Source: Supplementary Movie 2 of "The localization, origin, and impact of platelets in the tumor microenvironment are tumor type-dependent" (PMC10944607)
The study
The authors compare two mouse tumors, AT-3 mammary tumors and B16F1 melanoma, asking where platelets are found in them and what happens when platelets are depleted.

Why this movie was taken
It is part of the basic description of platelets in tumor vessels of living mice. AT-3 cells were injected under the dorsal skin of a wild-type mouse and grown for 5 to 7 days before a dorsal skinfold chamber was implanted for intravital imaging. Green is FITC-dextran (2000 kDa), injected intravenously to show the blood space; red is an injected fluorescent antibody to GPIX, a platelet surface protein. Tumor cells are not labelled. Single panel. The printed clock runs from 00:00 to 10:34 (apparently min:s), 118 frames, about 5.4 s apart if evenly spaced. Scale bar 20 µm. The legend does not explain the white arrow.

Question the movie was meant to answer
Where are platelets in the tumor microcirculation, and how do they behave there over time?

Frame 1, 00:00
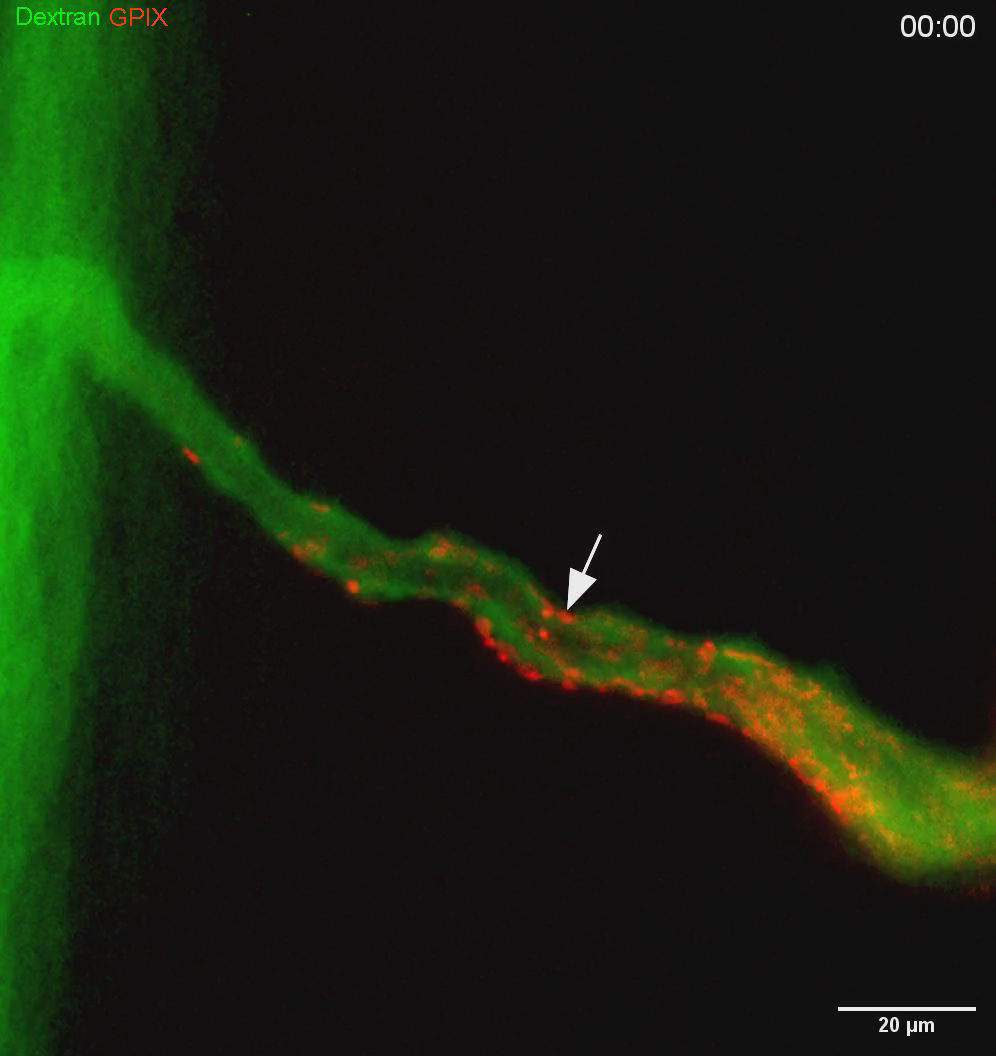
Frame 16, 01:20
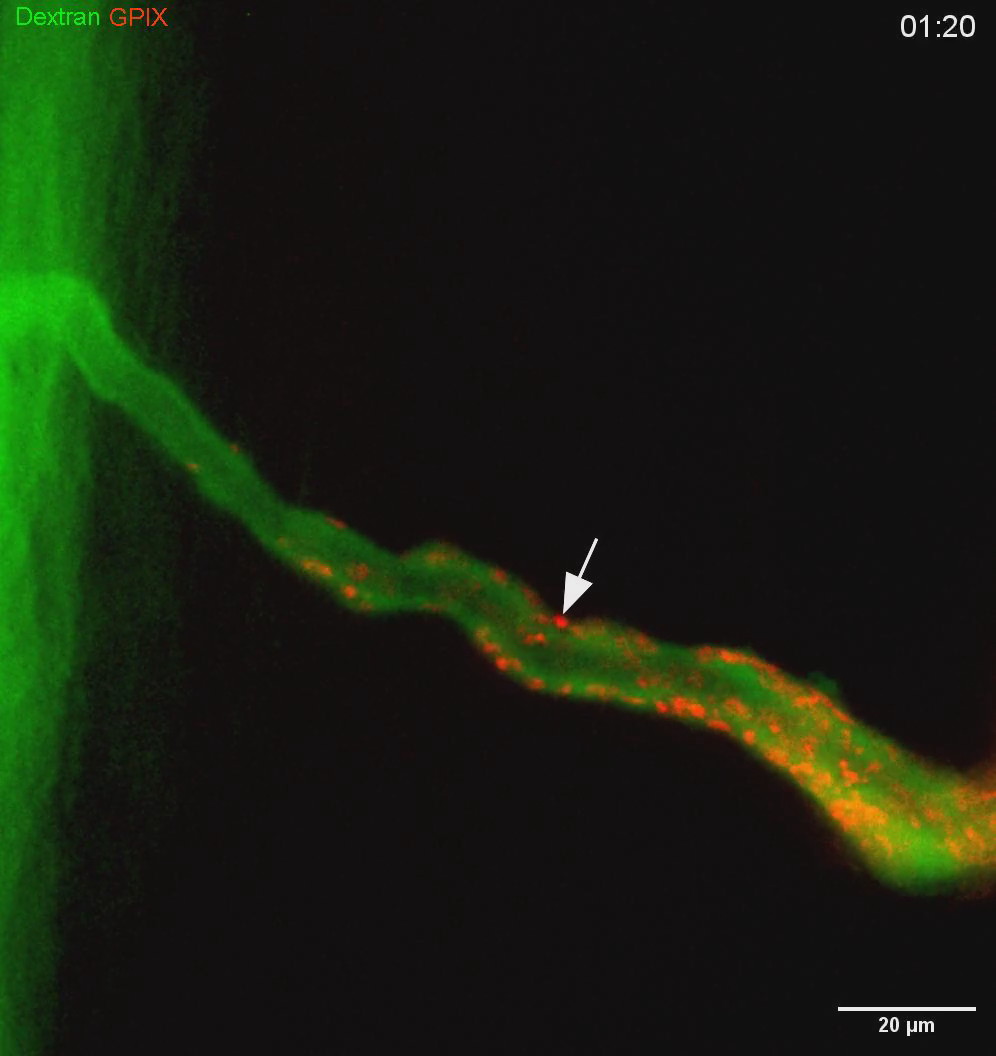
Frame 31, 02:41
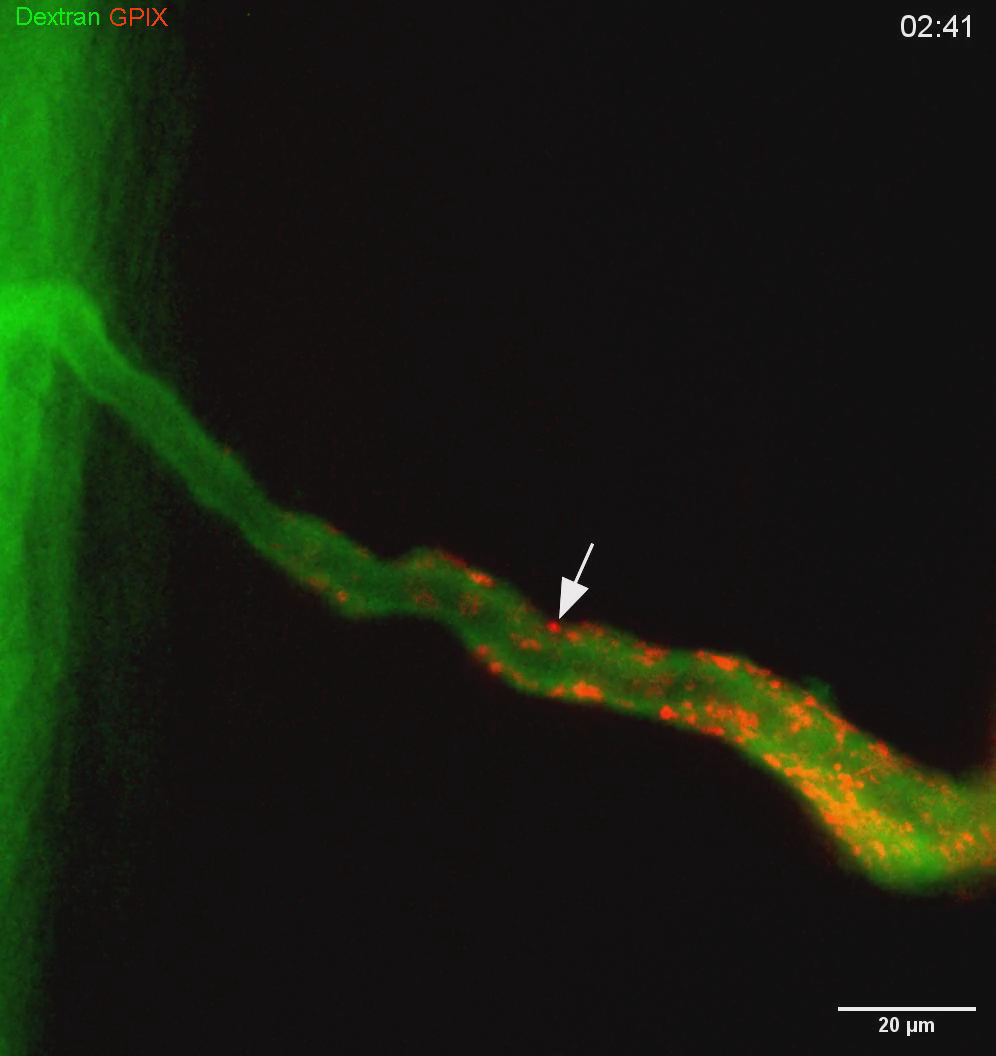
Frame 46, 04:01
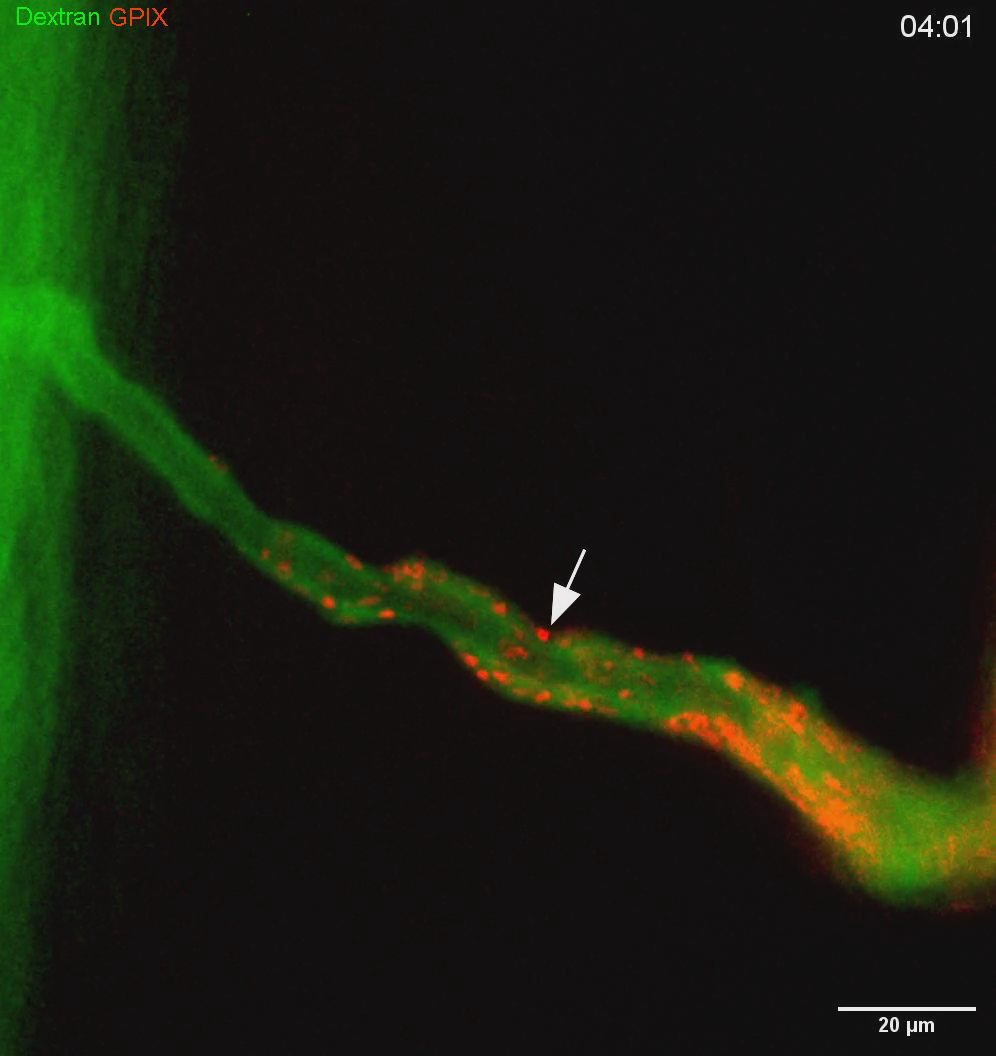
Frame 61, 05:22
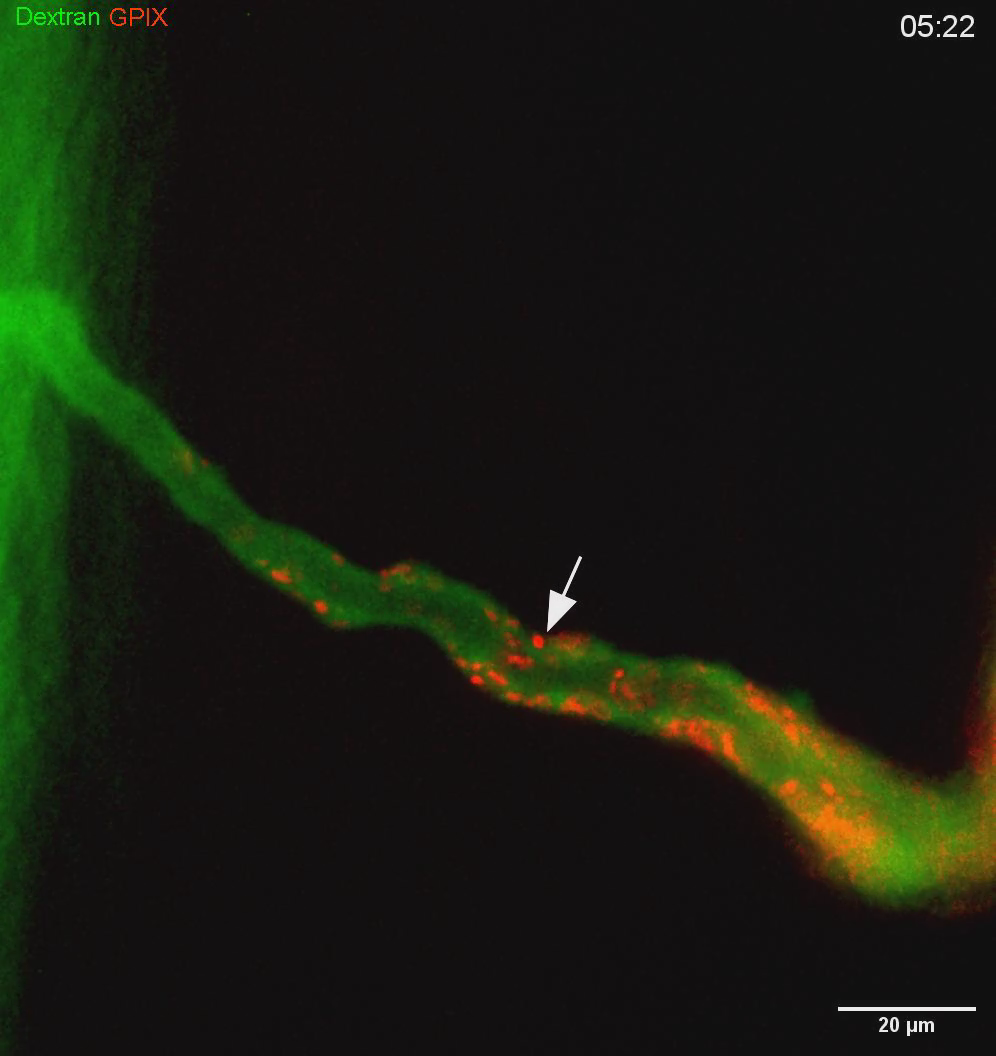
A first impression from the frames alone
Platelet retention changes sharply along one continuous vessel. Seen: the narrow stretch carries few GPIX spots, while the wall is heavily covered from just before the arrow through the wide segment and bend. Earlier notes estimate that about 80% of spots stay in place over 11 s beyond the arrow, against about 40% nearer the large vessel, where the corner platelet nevertheless stays sharp. Established: shear and endothelial state both control platelet adhesion. Inference: lower shear after widening, or a local patch of inflamed or von Willebrand factor-rich endothelium, could set the boundary. Greater wall area in view in the wide segment adds to the density difference but should not by itself change turnover.

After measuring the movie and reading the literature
Clinging platelets are denser along one vessel stretch
In the one mouse tumor vessel measured, clinging platelets are about three to four times denser in one stretch than in the slightly narrower stretch before it, but how long each one stays is not clearly different and the cause is untested.

The tests that would settle the cause, red-cell velocity, flow direction and staining of the same wall, cannot be done on this movie. What follows describes one vessel.

Platelets are not spread evenly along it. After removing drift and straightening the branch, the first 36 um from the large vessel is almost bare, 36-68 um holds scattered platelets, and between about 68 and 76 um coverage climbs from about 0.15 to 0.53 and stays high. The lumen widens only from about 8-9 to 10 um there. Per wall area, spots more than double, 1.7 to 3.9 per 100 um2; stable platelets per length rise about 3.7-fold, while passing single-frame spots are about as common on both sides. Edges are mostly equally sharp, so focus is an unlikely cause; at the bend, blur makes counts unreliable.

It is not one clean boundary. Density also rises near 36 and 105 um, and a cluster of stable platelets sits upstream at 44-52 um, against which the step is only two- to three-fold.

The turnover half of the claim is weak. After about 11 s, 45% of spots before the step and 59% after it remain; corrected for accidental overlap, 37% and 46%. The gap narrows by 20 frames and is reversed by 60 frames, 18% and 13%. Once seen three or more times, platelets last similarly on both sides. More newly seen spots reach that point beyond the step, 159 of 498 against 55 of 340, but crowding doubles accidental linking there, so I do not conclude that capture itself changes. Residual slip near the linking tolerance could also shorten tracks downstream.

A change in the wall, such as a capillary becoming a venule, is my preferred but untested reading at about 45%; falling shear is nearly as likely. Creep directions, 18 tracks away from the large vessel and 12 toward it, do not fix the flow direction.

The step was seen in 0 of 5 other movies opened, by eye; patchy stationary platelets were seen in 2 of 2 comparable tumor movies. The source reports firm, minutes-long adhesion and appears to show this vessel in Fig. 3 without measuring position. For leukocytes, adhesion changing with vessel segment is established. This is best filed as one new example of a known kind.

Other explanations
1) Lower shear as the lumen widens, ~35%. For: density broadly follows width from 7 to 14 um, with several rises. Against: the largest rise is at a small width change. Streak length gave no sign of faster flow upstream (median along-axis 2.3, 2.5, 2.9 um in A, B, C), but exposure is unknown, so this test does not decide.
2) Wall bulges or recirculation, ~10%. For: stable spots lie at bulges at s~48, 58, 78 by eye. Against: coverage stays high to s~101. Not tested statistically.
3) Chance placement of a few long-lived adhesions in one vessel, ~5% for the whole contrast and more for its sharpness. Not tested: needs more vessels.
4) Focus, depth or visible wall area, ~5% for the main step; strong at the bend. No z-stack exists to close it.
5) Crowding makes turnover look slower: shown in part. Chance match is 0.12 in B and 0.24 in C; it removes much of the turnover contrast and may explain part or most of the apparent doubling of capture.

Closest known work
Nearest: PMC5438556 (opened, passages): leukocyte rolling occurs in DARC+ venules and not DARC- microvessels; the endothelial change occurs where capillaries merge into a venule or slightly upstream, and it credits endothelial rather than hemodynamic differences (citing Ley & Gaehtgens 1991, not opened). Same: adhesion changing by segment along microvessels. Differs: leukocytes, healthy skin. PMC1550823 (opened, passages): platelet rolling and sticking counted in liver postsinusoidal venules and sinusoids in sepsis. Differs: no profile within one vessel, no tumor. PMC10944607 (source, opened): firm single-platelet adhesion in tumor vessels. Manegold et al. is known only from the source's discussion. What is left as new: one axial platelet-density profile in one tumor vessel.

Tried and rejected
First registration slid along the vessel and was replaced. Red intensity alone not used because haze rises toward the bend. Streak length as speed proxy: no sign of faster flow upstream, confounded. Track displacement as flow direction: 18 against 12, not decisive. Zones beyond s~98 left out of the dwell comparison for poor local registration; their short-lag persistence was 0.43-0.54 but near zero at 60 frames. An earlier wording, 'more catching, not longer holding', is withdrawn as a finding because crowding was not corrected. Checks failed on unopened folders. Searches 26-29 and 34-36 found no axial platelet profile in a tumor vessel; they cover open-access titles and abstracts only.

